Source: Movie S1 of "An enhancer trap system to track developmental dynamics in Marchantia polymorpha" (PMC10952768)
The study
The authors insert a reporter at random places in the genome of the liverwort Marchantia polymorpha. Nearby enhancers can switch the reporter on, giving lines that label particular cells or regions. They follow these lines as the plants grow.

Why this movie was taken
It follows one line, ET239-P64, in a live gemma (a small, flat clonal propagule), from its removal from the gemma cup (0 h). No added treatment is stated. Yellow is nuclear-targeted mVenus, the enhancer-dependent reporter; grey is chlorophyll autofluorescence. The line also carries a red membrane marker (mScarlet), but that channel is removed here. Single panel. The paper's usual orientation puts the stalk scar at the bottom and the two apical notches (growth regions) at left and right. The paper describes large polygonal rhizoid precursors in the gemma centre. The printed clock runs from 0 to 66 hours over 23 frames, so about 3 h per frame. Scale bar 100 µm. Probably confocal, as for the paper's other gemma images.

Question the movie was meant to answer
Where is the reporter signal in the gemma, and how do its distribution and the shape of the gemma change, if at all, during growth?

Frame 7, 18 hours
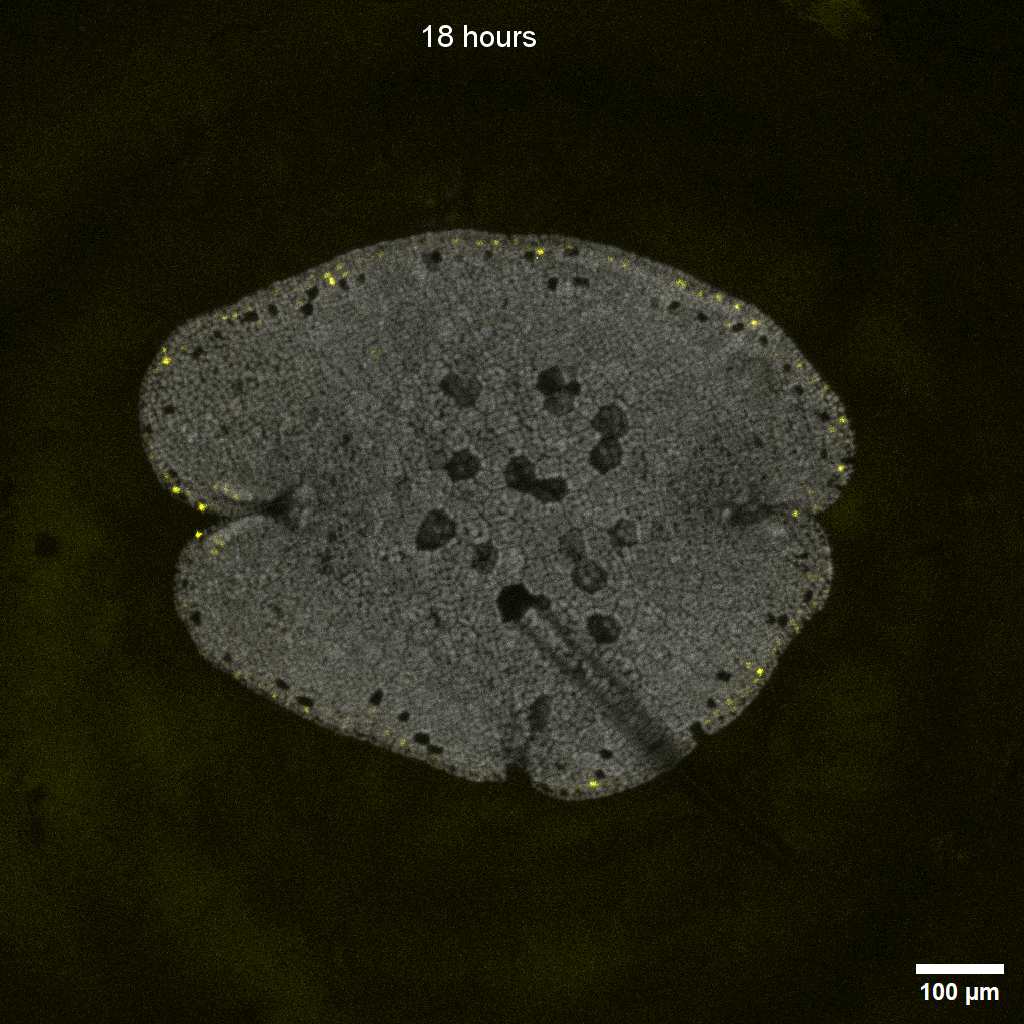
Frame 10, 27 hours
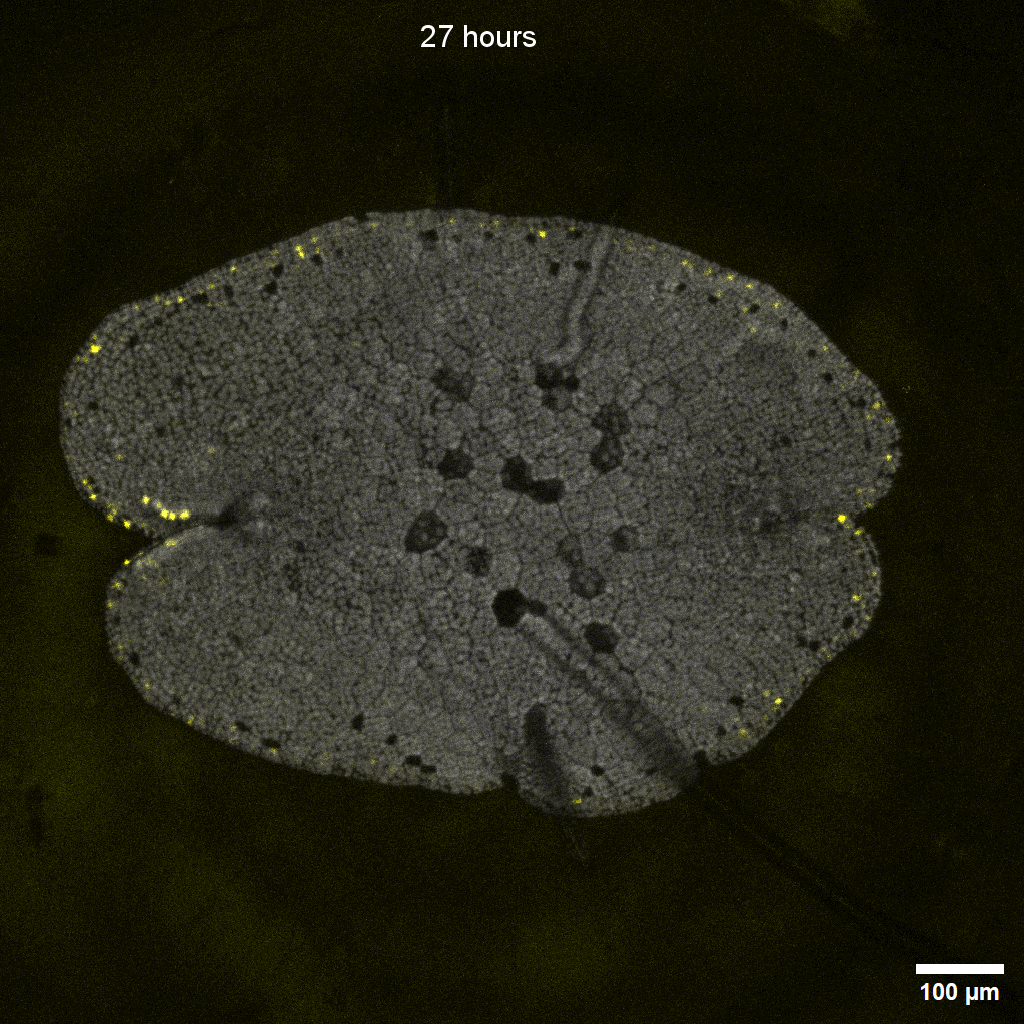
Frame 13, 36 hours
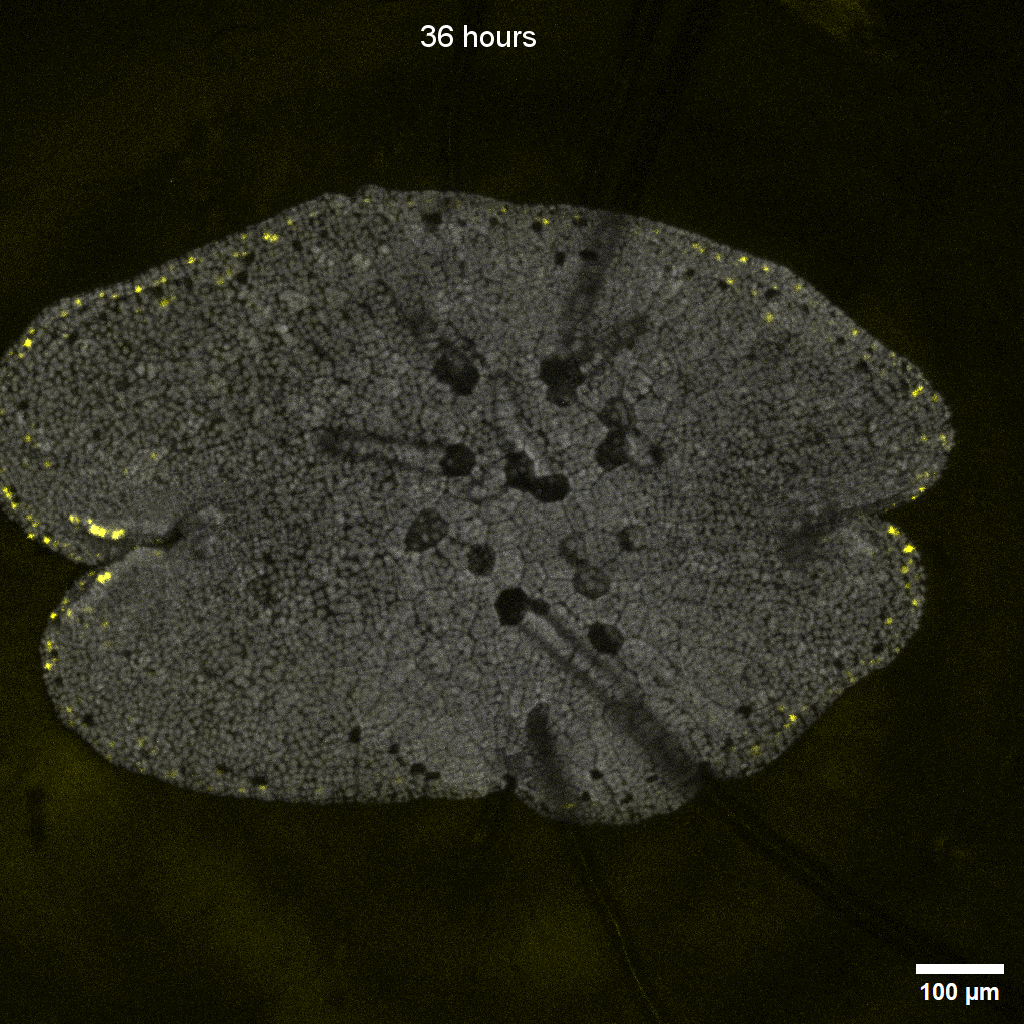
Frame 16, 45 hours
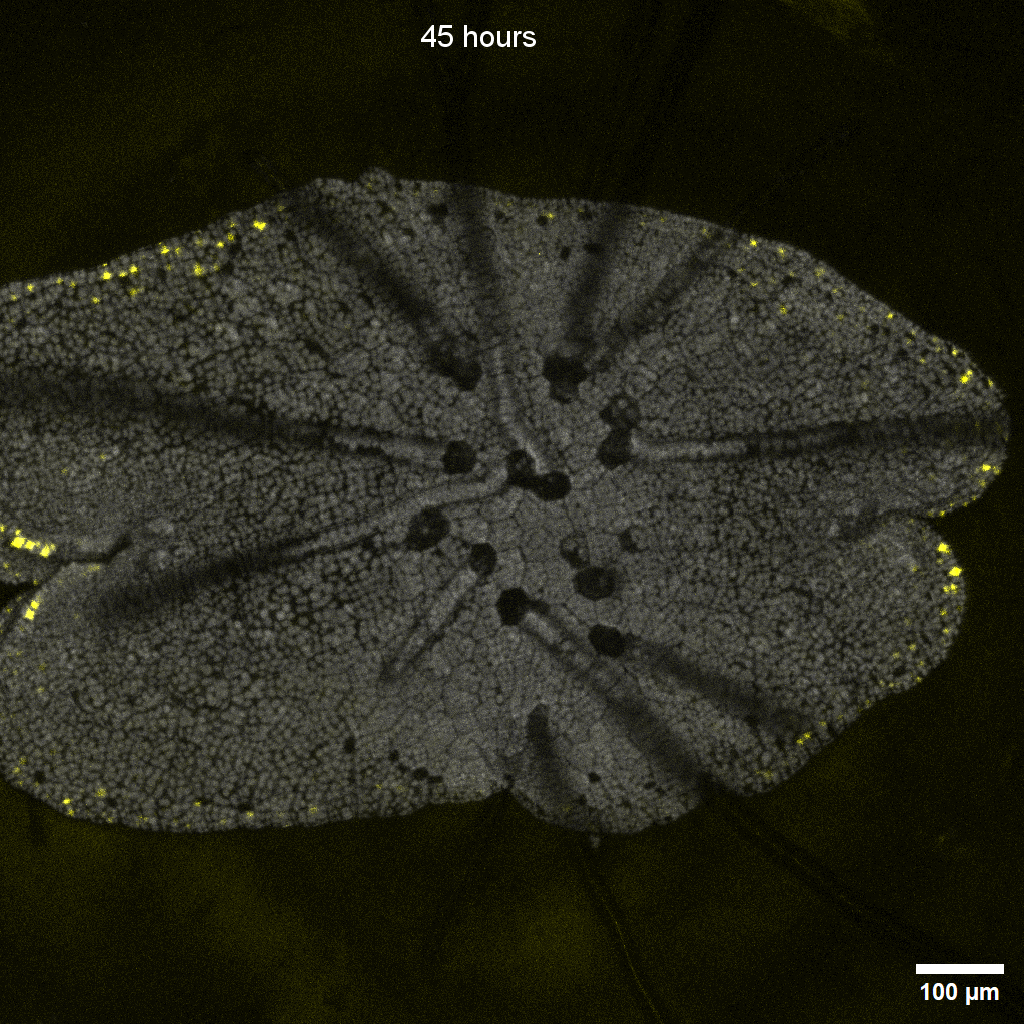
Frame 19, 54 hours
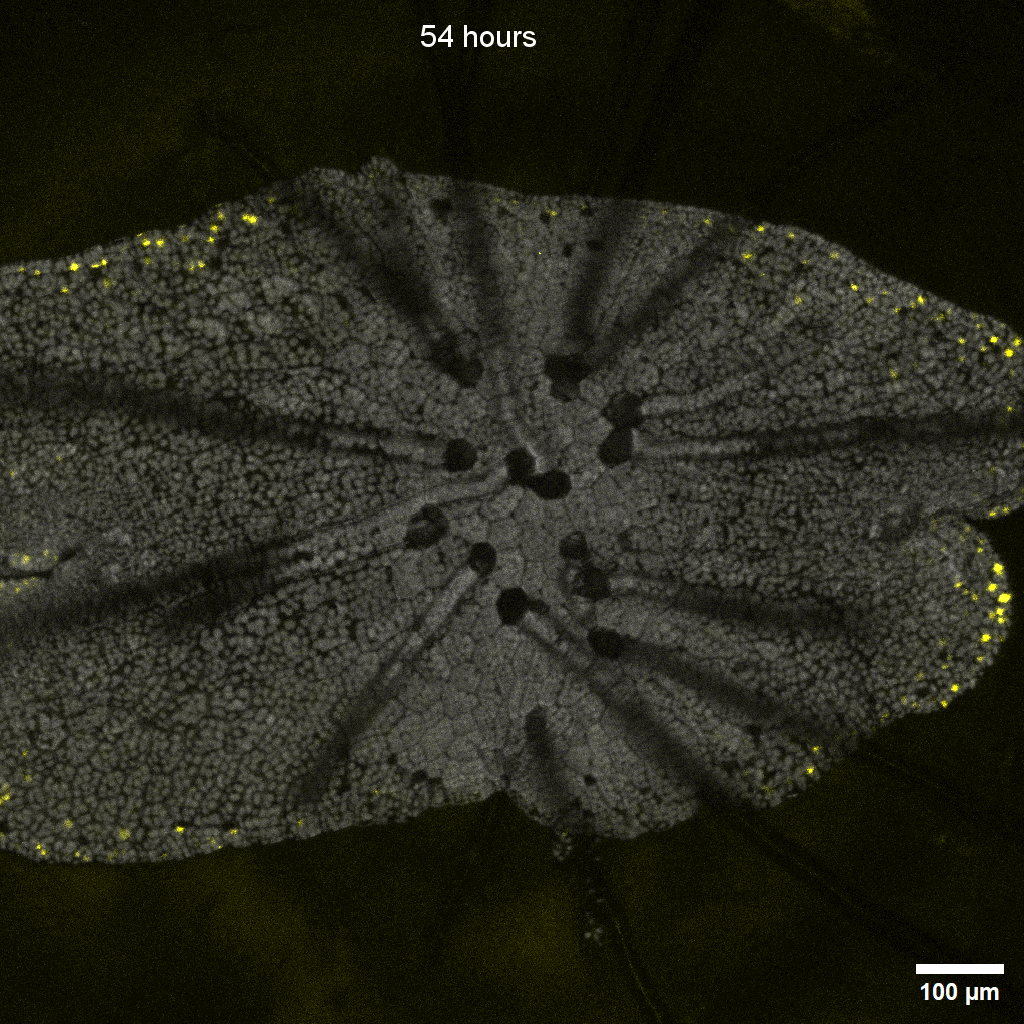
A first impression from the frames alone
The half with the faster notch leads in several reporter events by a similar lag, as if each half runs its own developmental clock. Seen: the inner mVenus row appears at the faster notch at about 18-24 h and at the slower notch from about 42 h. The apical flank of the faster half brightens at about 36-42 h and the matching flank of the slower half mainly at 57-63 h. Both lags are roughly 20 h, in one gemma on one medium. Inference: each notch may set the developmental age of its own half, including margin far from the pit, rather than the whole gemma counting time from cup removal. The background does not describe this coupling.

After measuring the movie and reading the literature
One gemma's left half leads its right
In one Marchantia gemma the left half grew faster and its upper edge reporter brightened about 9-22 hours before the right, but the lower edges did not join in and the one comparable movie did not show the same pattern, so a separate clock for each half is not supported.

The tests that would decide this claim, many gemmae and removal of one notch with timed imaging, cannot be run here, and the one replicate came out against it. What follows concerns one gemma.

A Marchantia gemma has two growth notches. The first reader proposed that in this gemma the left half leads the right by a similar lag of about 20 h in several reporter events, as though each notch sets the age of its own half.

A lead is there. I traced bright nuclei back to their starting positions and compared matched tissue on both sides. The left upper flank brightens from about 20-24 h, the right from about 33-42 h, and fixed levels are reached 10-22 h later on the right. The brightest nuclei agree, at about 18-20 h. The second margin row appears at the upper-left lip by 15-18 h and the lower-right lip at 36-42 h. Chlorophyll brightness matches on both sides, which makes tilt unlikely.

The halves also grow differently. From equal areas, the right takes 1.47-1.65 times as long to reach each size. I then asked whether reporter curves align better on half-area than on clock time. In the upper margin they do, in 12 of 12 overlapping measures, but a simple fitted delay of 9-18 h does better in 9 of them, so I cannot say that reporter and growth share one rate.

Several results oppose a clock for the whole half. The lower flanks do not brighten on either side, and the far upper margin barely changes. The two lips of the left notch differ from each other by about 10 h, so the row gives no single lag. On the right, the flank starts before or with its row. In movie S2 the halves grow almost equally and the caption puts the left row first, yet the larger upper-flank rise is on the right, and distal flanks stay low while notch signal rises more than tenfold.

The ordinary reading is that one notch was faster and that a reporter of tissue made near notches rose earlier there. The source captions already report differences between notches and plants in row timing, and Fig. S1j-k pictures lobe margins brightening over days. Solly and colleagues found that growth fits the summed influence of both notches better than the nearest alone, and a 2026 ablation study shows that the notches influence each other. Neither measured this reporter.

What is left is a modest, unreplicated lead of one half in growth, row and upper-flank signal. Its cause is untested.

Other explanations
1. Notch-set clock for the whole half (about 0.12). For: a constant 9-18 h shift fits the upper flank well. Against: growth lag drifts 4 to 18 h; row lag 10-27 h; lower flanks and far margin take no part; right flank starts before or with its inner row; S2 leaders differ.
2. Independent local causes in the same order by chance (oil-cell neighbours, curvature, contact with medium) (about 0.23). For: left spots lie beside particular oil cells; upper/lower difference; S2 mismatch. Against: matched upper bins show the same shifted rise.
3. Tilt or focus (about 0.10). For: no z-data; bright ridge at left notch at 0 h. Against: matched chlorophyll and a real growth difference.
Head start in the cup is compatible with any of these; half areas are equal at 0 h (112,141 and 112,735 px).

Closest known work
Nearest opened: PMC5226888 (Solly 2017, passages). Same: notches govern regional growth; it compares nearest-notch ("intrinsic") with summed control, and its data favour summed; growth persists at least 3 days after excision. Differs: older thalli, no margin reporter, no natural left/right asynchrony.
PMC13320805 (2026, passages). Same: notches influence each other; a partly ablated notch can stop when the other is intact. Differs: no flank-timing measurement in the passages read.
PMC10952768 (source, opened): notch-to-notch row difference in captions.
PMC11634034: abstract only.
Left as new: in one gemma, a measured 1.5-1.65x growth difference between halves accompanied by a 9-22 h upper-flank lag.

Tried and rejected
One lag of about 20 h for all events: rejected. My own first reading, that reporter timing follows a rate ratio rather than an offset: dropped after a check, where a constant shift fitted better in 9 of 12 measures; the ratio holds for growth only. My first statement that S2 flanks do not brighten: narrowed, since one upper-right bin rises 2.1-2.4x. Flank triggered by the inner row: not supported (right side order). Whole-half effect: rejected for lower flanks and far margin. Uneven illumination: rejected. A check gave no output and was redone as a check. Searches found no paper on half-specific clocks in gemmae; they cover open titles and abstracts only.

